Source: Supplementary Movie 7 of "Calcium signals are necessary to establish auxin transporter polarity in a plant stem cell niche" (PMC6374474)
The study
The authors image dissected Arabidopsis inflorescence shoot apical meristems (SAMs), disturb them mechanically or with calcium-blocking chemicals, and examine cytoplasmic calcium, the auxin transporter PIN1 and microtubules.

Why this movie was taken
It is part of the basic description of calcium behaviour in the SAM under deliberate mechanical stimulation. A pulled glass pipette (tip 3-5 µm, about one cell wide) on a micromanipulator presses the SAM from the side during confocal imaging, often injuring some cells at the contact point. No inhibitor is mentioned for this sample. Magenta is R-GECO1, a cytoplasmic calcium reporter (brighter when calcium rises); gray is the membrane marker 29-1 fused to GFP, which outlines cells. Single panel, 2D optical section, 1 s between frames; the printed clock runs from 00:00 to 02:26 (min:s). The scale bar is probably 20 µm, as in the matching figure. The text does not say at what clock time the pipette touches.

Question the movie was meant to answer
Does calcium change in the SAM when it is mechanically stimulated, and if so, where and when?

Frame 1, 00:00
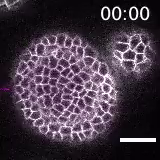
The meristem is at rest, with cytoplasmic calcium low in every cell: R-GECO1 is dim and fairly even across the section, and no cell or patch stands out. The slightly stronger reporter signal in the interior could reflect expression or optical depth, so I would not read it as a calcium gradient yet.

This dome of small, tightly walled cells is the shoot's growing tip. The optical section cuts the epidermis as an outer ring and passes through deeper cells inside it, all outlined by the membrane marker. The separate cluster of cells beside it is probably the top of a young flower bud. In such meristems, central stem cells renew the tissue while PIN1 directs auxin to flank sites where flowers start. Because turgid cells share walls, pushing one strains its neighbours.

In plant cells generally, pumps and exchangers keep cytosolic calcium near 100 nM, far below wall and vacuole levels, so opening channels or tearing a membrane lets it rise within seconds. The experiment asks whether pressing does this, and how far the rise spreads. The thin streak just outside one flank is probably the pipette tip; the nearby cells are neither dented nor brighter, so there is no sign of a response yet.

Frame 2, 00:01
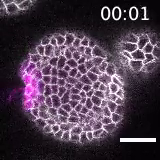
The cells under the pipette flood their cytoplasm with calcium within about one second of being pushed. R-GECO1 jumps in a patch of flank cells about two to three cells deep, strongest in the epidermis and the layer beneath and fading at the edges. The response sits where the streak pointed, which supports reading that streak as the pipette.

The flank has flattened there, while the rest of the dome and the neighbouring bud shifted away together, so much of the push moved the whole apex rather than squeezing it. Distant cells were carried along yet stay dim, so displacement alone does not trigger the rise; local deformation or damage probably does.

The patch spans roughly 25 µm, far wider than the 3-5 µm tip. Strain shared through the walls could open stretch-sensitive channels in several cells at once, or a signal could already have passed from injured cells; one-second sampling cannot separate these. Most outlines persist in the patch, but small membrane tears remain possible.

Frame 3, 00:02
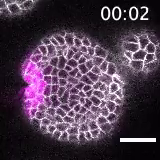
The calcium rise is intensifying and recruiting neighbours. Cells at the inner edge of the patch that were only faintly raised a second ago now have bright R-GECO1, and those just beyond have begun to rise weakly. The front has gained roughly one cell inward and a cell or so along the epidermis in each direction, while the rest of the dome and the bud stay dim.

The epidermis now folds into a sharp notch mid-patch, probably marking the pipette contact. The responding cells lie on both sides of it, as expected if strain or a signal radiates from that point.

This graded, outward recruitment suggests cell-to-cell relay, perhaps through plasmodesmata or wall-borne signals from injured cells that open channels in their neighbours. However, the dent has also changed, so newly strained cells could be responding directly. The strong reporter signal now masks many membranes in the patch, so injury there cannot be judged.

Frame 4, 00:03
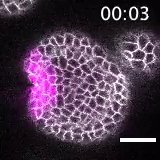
The calcium rise keeps moving inward, cell by cell. The row that was only faintly raised a second ago now has strong R-GECO1 signal, and the next row in has begun a weak rise. Along the epidermis the response also strengthens at both ends of the patch, while the far side and the bud remain dim. The front has crossed about one cell in this second, roughly 4-5 µm.

The newly bright cells keep recognisable outlines with little obvious squashing. This favours a relayed signal over direct deformation, although small wall strains would not show. The front steps sharply at cell borders, so each cell probably raises its own calcium once triggered, by channel opening or release from stores, rather than calcium simply diffusing from the wound.

The pipette is probably still pressing: the notch persists and most of the dome has shifted about 2.5 µm further inward. The bud and the shoulder facing it are still in their old places, but the section is scanned line by line and they were probably recorded just before this push, so their stillness does not show that the dome moved alone. Injured cells still cannot be identified within the bright patch.

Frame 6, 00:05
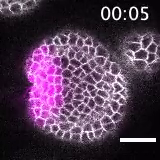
The calcium rise keeps recruiting cells, but more slowly: the inner front has gained about one cell row in two seconds, roughly 2 µm/s against 4-5 µm/s before. The row that was faint at 00:03 rose moderately at 00:04 and strongly by 00:05, so each cell takes a second or two to fill. The epidermis has gained about one cell at each end of the patch. The far side and the bud remain dim.

The bud and the shoulder facing it have now moved by about 1.5 µm, so the last push carried the neighbouring organ along too. These displaced cells stay dim and the newly recruited cells keep their shapes, which again favours relay over direct strain. The front runs nearly parallel to the flank rather than curving around the notch, so the broad patch of already active cells probably feeds the spread. The slowing could mean that a diffusing trigger is being diluted or that later cells reach threshold more slowly.

The first responders remain bright, so calcium entry or release there still matches or outpaces removal, although saturation could hide an early decline.

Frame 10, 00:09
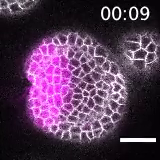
The calcium rise is still being passed inward, but recruitment is slowing again: the front gains about one cell row, 5-6 µm, in four seconds, or roughly 1.5 µm/s. Cells in that row were faintly raised at 00:06-00:07, rose unevenly and have strong R-GECO1 by 00:09, while a few cells beyond are only slightly raised. One cell beneath the epidermis, on the shoulder away from the bud, begins to rise at about 00:08, some 10 µm ahead of the front beside it. The response also gains about a cell at each end along the flank; the far side and the bud stay dim.

The dome now barely moves and the recruited cells keep their shapes, strengthening the case for relay. A fully self-renewing wave should hold its speed, so this steady slowing suggests a trigger weakening with distance, perhaps diffusing through plasmodesmata or walls, with each cell amplifying it locally.

Most first responders stay strongly raised, close to the brightest the display can show, so any early calcium removal there would be hidden. One small epidermal cell at the edge of the notch is the exception, losing about a quarter of its signal since 00:03; it may be leaking reporter or clearing calcium. The notch persists, so the pipette is probably still in place.

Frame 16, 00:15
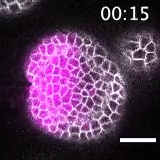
The calcium rise is still being relayed inward at roughly 1.2-1.6 µm/s, little changed from before: about two more cell rows, 7-10 µm, have joined in six seconds. Each fills gradually, from faint to moderate or strong R-GECO1. The epidermis and cells just beneath it on one shoulder of the dome recruit faster, gaining about three or four cells, so the relay is not equally quick in all directions. The dome hardly moves, which argues against fresh strain as the cause.

One small interior cell rose at about 00:10-00:12, two or three cells and some six seconds ahead of its neighbours, and stays moderately raised while most cells between remain low. The early cell beneath the epidermis on the shoulder away from the bud has also kept rising. These may be more sensitive cells, cells reached through another plane, or spontaneously active ones. They mean that a strict relay, in which each cell must wait for its in-plane neighbour, does not explain everything; a trigger spreading ahead of the visible front, read by cells of different sensitivity, would.

The outermost rim of the pressed flank is only slightly dimmer, and the cells just inside it stay close to the display ceiling, so recovery there is not yet established. The far epidermis and the bud remain low.

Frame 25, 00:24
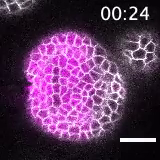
The calcium rise is still crossing the dome, while some cells behind the front have begun to recover. The inner front has gained one to two cell rows in nine seconds, about 0.6-0.9 µm/s, so it has slowed again. The newest cells also rise less strongly than those near the contact. Distance has grown roughly with the square root of time since the push, as expected when a diffusing trigger is thinned with distance and each cell responds once enough arrives. In other Arabidopsis tissue, local wound and touch waves slow in this way; amino acids diffusing through the walls were proposed to drive them, and closing plasmodesmata left wound waves unchanged [PMC9586480]. Whether the meristem uses the same trigger is a guess. The shoulder that lagged has caught up, gaining about four epidermal cells.

A file of cells about 15 µm in from the pipette, strongly raised until about 00:21, loses much of its R-GECO1 signal by 00:24. These neighbours were recruited at about the same time, so each probably runs a similar pulse of roughly 20 s before channels close and pumps clear the calcium. Cells nearer the contact responded earlier yet stay bright, so pressing or injury probably sustains entry there.

One isolated cell near the far flank is slightly raised, but the bud stays low.

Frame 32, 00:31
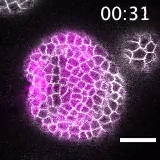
The meristem's calcium response is separating into a sustained zone at the contact and a pulse still crossing the dome, with recovering cells between them. The file that began to dim by 00:24 drops further, and R-GECO1 then falls in cells at its ends and on both shoulders of the pressed flank. Cells on the contact side of the file also dim, though less, so the sustained zone has shrunk to roughly the outer 10 µm. Recovery therefore does not simply follow recruitment order, and my estimate of a uniform 20 s pulse was too simple.

The recovered file stays low despite raised neighbours on both sides. Its cells are probably refractory, with channels inactivated while pumps clear calcium, or less well coupled. Such a state would help keep the relay moving outward.

Ahead, about one more row fills gradually, 4-5 µm in seven seconds, so the front advances at much the same 0.6 µm/s. Cells beneath the far epidermis have begun a faint rise, while the outermost far cells and the bud remain low, and the isolated far-flank cell has dimmed.

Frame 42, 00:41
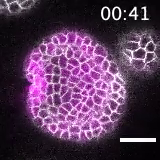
The meristem is shifting from spreading calcium to clearing it. Cells across the middle of the dome, strongly raised at 00:31, steadily lose R-GECO1 signal from about 00:34. Their decline is broad and gradual rather than a sharp trailing edge, so pumps are probably overtaking entry in many cells at once, each on its own schedule. The first file to recover stays low, and its neighbours approach its level. Bleaching is an unlikely main cause, because cells ahead brighten meanwhile.

The front still moves, but slowly and weakly: about one row, 5-7 µm, joins in ten seconds. Cells beneath the far epidermis have roughly doubled their resting signal, which is still only a fraction of the rise near the contact, and the outermost far cells have begun to follow. Epidermal and underlying cells on the shoulder facing the bud also rise. Falling amplitude fits a trigger that weakens with distance.

The bud is not wholly silent. One of its cells doubles its R-GECO1 signal between about 00:33 and 00:40, and the cell beside it rises faintly, while the rest of the bud stays low. The signal may have reached it through deeper tissue joining bud and dome, or the cell may have fired by itself.

Cells around the notch remain strongly raised in a slightly narrower zone, consistent with continued pressing or injury.

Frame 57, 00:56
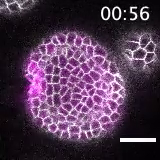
The meristem is now mostly clearing calcium, while the last of the spreading response reaches the flank opposite the pipette. R-GECO1 falls gradually through the centre and the shoulder facing the bud, with no sharp trailing edge, so pumps probably outpace entry in many cells together. The first file to recover remains lowest and has not fired again, which fits a refractory state, although a trigger too weak to restart it would look the same.

Cells beneath the far epidermis reached their peak by about 00:46 and have hardly fallen since, and only the outermost far cells still brighten slightly. The response has therefore crossed about 50 µm in under a minute, but arrives weakly, as expected if the trigger fades with distance. The one bud cell that rose has partly faded, and no other bud cell clearly joins it.

The sustained zone shrinks again along the flank, leaving strong calcium mainly around the persistent notch. The small cell at the notch's edge that dimmed early now has a dark interior inside a clear outline among bright neighbours; it may have leaked its reporter or cleared its calcium, and this section cannot tell which. A few shoulder cells recover late, so clearance varies between cells.

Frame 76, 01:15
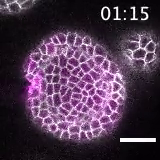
The meristem has stopped spreading the calcium signal and is slowly clearing it. R-GECO1 falls slightly further through the centre and on both shoulders, no new cells are clearly recruited on the far flank or in the bud, and far-flank cells keep nearly all of their small rise. The central decline is much slower than the first file's drop within a few seconds, so pumps probably now run only a little ahead of residual entry. Because no cells brighten now, bleaching could contribute to so small a change.

The sustained zone retreats toward the notch, from about 20 to 15 µm along the flank. Cells at its edges recover first, leaving one epidermal cell still moderately raised beside the core. Strain or wound signals probably fall below the level needed to hold calcium up with distance from the contact, while core cells, still pressed or leaky, cannot restore it.

The first file does not fire again beside this bright core, so steady high calcium next door is not enough to restart it. One shoulder cell just under the epidermis stays raised among recovered neighbours, so clearance remains cell-specific.

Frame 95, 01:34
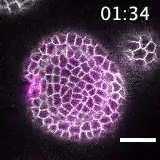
The meristem has almost stopped clearing calcium except near the contact, where the cells remain the only strong source. R-GECO1 fades in the shoulder cell that recovered late, and in the lone epidermal cell beside the core. These holdouts are therefore slow to clear rather than permanently leaky. The centre and far flank do not fall further, staying above the first recovered file, so pumps there probably nearly balance residual entry. No new wave starts, and no further bud cell responds.

The core shrinks by about a quarter. Its lower cell now shows a bright rim around a dimmer interior, perhaps cytoplasm pressed around a vacuole, although overlapping membrane signal could contribute. Continued reporter retention argues against every contact cell having burst, but smaller leaks remain possible.

A pointed, bright projection becomes distinct at about 01:33 on the outer face of the small dim cell at the notch's edge, whose outline still looks closed. It could be contact tissue pulled by a moving pipette or leaking cell contents; whether it persists should help decide. The dome itself has not yet sprung back.

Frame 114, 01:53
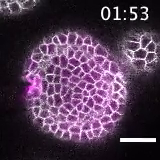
The meristem has settled into a near-steady state: a small core of high calcium at the contact, a raised centre and far flank, and no new wave. R-GECO1 barely changes across the dome over these 19 seconds. The centre and far interior stay at about twice the signal they had before the push, so most far-side cells keep nearly all of their small rise. The first cells to recover remain low beside the core, so pumps there appear to contain whatever the core releases. Elsewhere, entry and removal are probably close to balanced, although without calibration the remaining signal cannot be read as an absolute calcium level.

The core keeps its length of about 12 µm along the flank, and the notch persists, consistent with continued pressing or unrepaired damage. The pointed projection becomes a short, blunt arm that stays attached and does not disperse, favouring deformed contact tissue over freely leaking contents. The bright rim in the lower core cell is no longer distinct, which weakens my vacuole reading.

The sectioned area of both buds changes only slightly, little more than its usual fluctuation, so a slight focal shift may explain small differences. No further bud cell raises its calcium.

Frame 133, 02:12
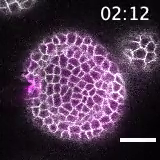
The meristem stays in the near-steady state reached by 01:53, and only the contact cells clearly change. The area of high calcium in the core shrinks by about a quarter, and R-GECO1 becomes weaker and patchier within it, especially in the lower cell, leaving the strongest signal at the notch itself. These cells may be slowly sealing leaks and pumping calcium out. Gradual loss of reporter from damaged cells, or bleaching of the brightest signal, would look similar.

The blunt arm of contact tissue remains attached and the notch has not relaxed, so the tissue is either still held by the pipette or lastingly deformed.

The first recovered cells stay low beside the core, and the centre stays modestly raised, so entry and removal still appear balanced there. One or two epidermal cells on the far flank look slightly brighter, but their outlines also shift, so a small focal change could explain this. No new wave starts, and no further bud cell responds.

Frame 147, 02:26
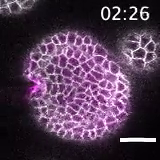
The meristem holds its near-steady calcium state until 02:25, then is displaced again in the very last frame. The notch moves roughly 2-3 µm inward and most of the dome shifts 2-4 µm away from the contact, so the pipette has probably pushed further, which would mean it was still touching the tissue. The upper dome and the nearby bud have not moved, but the section is scanned line by line and they were probably recorded just before the push; their stillness says nothing about how the force spreads.

R-GECO1 does not spread beyond the core, and the first recovered cells stay low. The cells have had less than a second to respond, however, so this cannot show whether the tissue is refractory or would have answered again.

Overall, local contact triggered a rise that crossed the dome within a minute. It then cleared mainly in cells on the pressed side and in the centre, leaving sustained calcium at the contact and a small lasting rise on the far side. Most bud cells stayed low, with one bud cell rising briefly as the wave reached the far flank.

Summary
The shoot meristem turns a local push into a calcium signal that crosses the tissue. At 00:00 cytoplasmic calcium is low throughout. By 00:01 cells across about 25 µm of the pressed flank have high R-GECO1 signal, probably through strain-opened channels, membrane damage or both. Neighbours then fill row by row with little visible deformation, which suggests a relayed or diffusing trigger. The front starts at 4-5 µm/s, runs near 1.5 µm/s from 00:05 to 00:15, then at about 0.6-0.9 µm/s, and weakens as it goes. Far-flank cells begin to rise at about 00:30 and most peak by 00:46.

Clearing overlaps with spreading. A file about 15 µm from the contact recovers by 00:24-00:31, and the centre fades from about 00:34, as pumps presumably overtake entry. From 01:15 the dome is almost steady, with the centre and far side still at about twice their resting signal and a shrinking bright core at the notch. One cell of the neighbouring bud doubles its signal at about 00:33-00:40 and partly fades; the other bud cells stay low or rise only faintly. In the last frame, 02:26, the dome is displaced again.

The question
Yes: calcium rises when this meristem is pressed, first at the contact and then across the dome. The movie answers where and when clearly for this sample and plane. Frames 00:00 and 00:01 show the onset within about a second; 00:05 and 00:31 show the spread; 00:41 to 00:56 show arrival at the far flank; 01:15 to 02:26 show partial clearing with sustained calcium at the contact.

The cause is answered only partly. Pressing and cell injury cannot be separated here, although a companion movie described as non-injurious (pipette withdrawal) shows a very similar wave. The mechanism of spread is inferred, and there is only one resting frame and no untouched control. A single section also cannot exclude spread through deeper cells.

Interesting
First, the file that recovers by 00:24-00:31 lies between raised cells and does not fire again, although cells nearer the contact stay bright. A similar low band appears in the pipette-withdrawal movie, and a low ring in the laser-ablation movie, so the pattern probably depends on distance from the stimulus rather than on those particular cells. They may be refractory or poorly coupled. Timed second stimuli and plasmodesmal dye-transfer tests could separate these.

Second, the front slows and weakens with distance, and a few cells rise ahead of it. This resembles a diffusing trigger that each cell amplifies. In other Arabidopsis tissue, local wound and touch waves slow similarly, are attributed to amino acids diffusing through walls, and in the wound case do not need open plasmodesmata [PMC9586480]. I am moderately confident, as out-of-plane spread and the choice of threshold affect the speed. Fast volumetric imaging, with glutamate-receptor mutants or calcium channel blockers, would test it.

Third, one bud cell responds as the wave reaches the far flank. It may be reached through tissue below the section or have fired by itself; one cell cannot decide. Imaging the boundary between bud and dome in depth would. The last-frame push leaves less than a second for a response, so it does not test whether the tissue is desensitised.

